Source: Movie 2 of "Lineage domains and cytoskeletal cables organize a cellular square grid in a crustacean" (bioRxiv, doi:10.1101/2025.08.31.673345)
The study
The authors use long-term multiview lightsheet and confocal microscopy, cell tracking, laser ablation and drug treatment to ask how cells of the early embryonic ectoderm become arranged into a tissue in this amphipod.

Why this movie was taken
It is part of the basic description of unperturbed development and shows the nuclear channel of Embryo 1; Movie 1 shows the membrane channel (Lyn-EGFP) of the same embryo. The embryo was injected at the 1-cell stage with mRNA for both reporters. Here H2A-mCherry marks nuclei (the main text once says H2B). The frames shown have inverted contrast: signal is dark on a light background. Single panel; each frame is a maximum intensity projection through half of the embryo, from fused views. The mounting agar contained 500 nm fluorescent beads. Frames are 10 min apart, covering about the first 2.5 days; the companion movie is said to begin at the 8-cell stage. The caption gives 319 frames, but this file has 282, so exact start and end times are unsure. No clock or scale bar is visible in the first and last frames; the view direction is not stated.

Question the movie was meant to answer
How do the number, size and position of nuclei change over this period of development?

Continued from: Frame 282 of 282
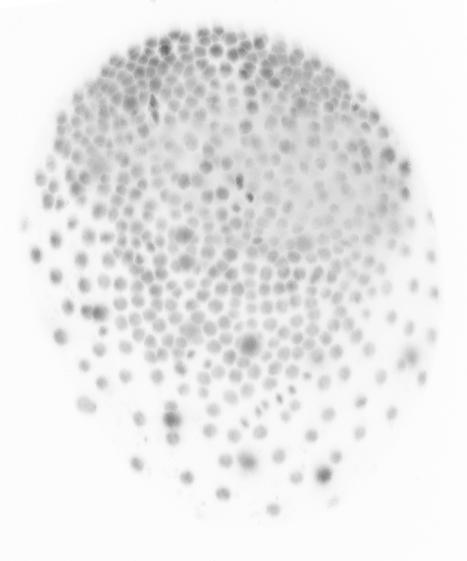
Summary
The *Parhyale* embryo partitions a fixed mass of yolk and cytoplasm into ever smaller cells, then rearranges them into a sheet over about 47 h (282 frames at 10 min; the membrane movie runs about 6 h longer). It starts as a few huge blastomeres whose staggered cleavages double visible nuclei roughly every 2.5 h until about 10 h, except for a slow polar lineage. From about 9 to 15 h, surface cells converge on a polar cluster where nuclei fade stepwise without condensing. Gastrulation is the best explanation: cells probably sink while neighbours close over them.

Division then becomes slower and regional, with some flank cells delaying mitosis for hours. By 24 h a density gradient separates the upper half from sparse lower cells, probably a germ disc, which in *Parhyale* gathers at the anterior pole after the gastrulation rosette [PMC3878990]. Its lower edge advances to about 31 h, retreats to 36 h, then spreads as the lower sheet stretches toward the lower pole. By 47 h the sheet is fine-grained and fairly even, with short rows but no established grid, and strongly labelled nuclei move beneath it. H2A-mCherry first accumulates, then fades, probably through dilution and mRNA decay.

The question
The movie answers it partly. Number is clearest: visible nuclei rise from two at the start to about 50 at 8.5 h (frame 52), 90 at 10.5 h (frame 64), 150 at 24 h (frame 145), 240 at 30 h (frame 181) and very roughly 420 at 42 h (frame 253). These are half-embryo counts, altered by arrival, sinking and overlap.

Size falls overall, but unevenly: large interphase nuclei persist where division is delayed (frames 64 to 109) before sizes converge (frames 145 to 282). Saturation and blur prevent exact measurement.

Position changes from scattered, through convergence (frames 52 to 84), to a dense sheet with sparse lower cells (frames 145 to 282) that keeps flowing: its flank streams downward (frames 157 to 181) and its lower part stretches (frames 226 to 253), while the last shift (frames 277 to 282) largely moves the whole cell layer. Depth, lineage and final grid order stay unresolved.

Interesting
Mitosis is delayed locally. The polar cell's two daughters wait about 4.5 h, nearly twice the usual cycle; four neighbouring large nuclei divide one by one between about 11 and 14 h; and flank cells wait hours longer than the mid-sheet. This could reflect lineage-specific cycle control or a yolk-rich cytoplasm. I am confident of the delay, not its cause. Tracking from the 8-cell stage with a cell-cycle reporter, plus ablating the suspected parent blastomere, would test it.

Closure over the internalization site looks lopsided. At 13 to 14 h the far flank advances while the opposite flank barely moves, so one side may supply most of the pull or push. I am moderately sure, since viewing angle and tilt distort movement. Three-dimensional tracking against beads, then laser ablation of either flank, would test it.

Large, strongly labelled nuclei move beneath the late sheet. They may be internal cells that divided little and retained reporter. I am fairly sure they are deep but unsure of identity. Optical sections, backward tracking and mesoderm or germline markers would identify them.

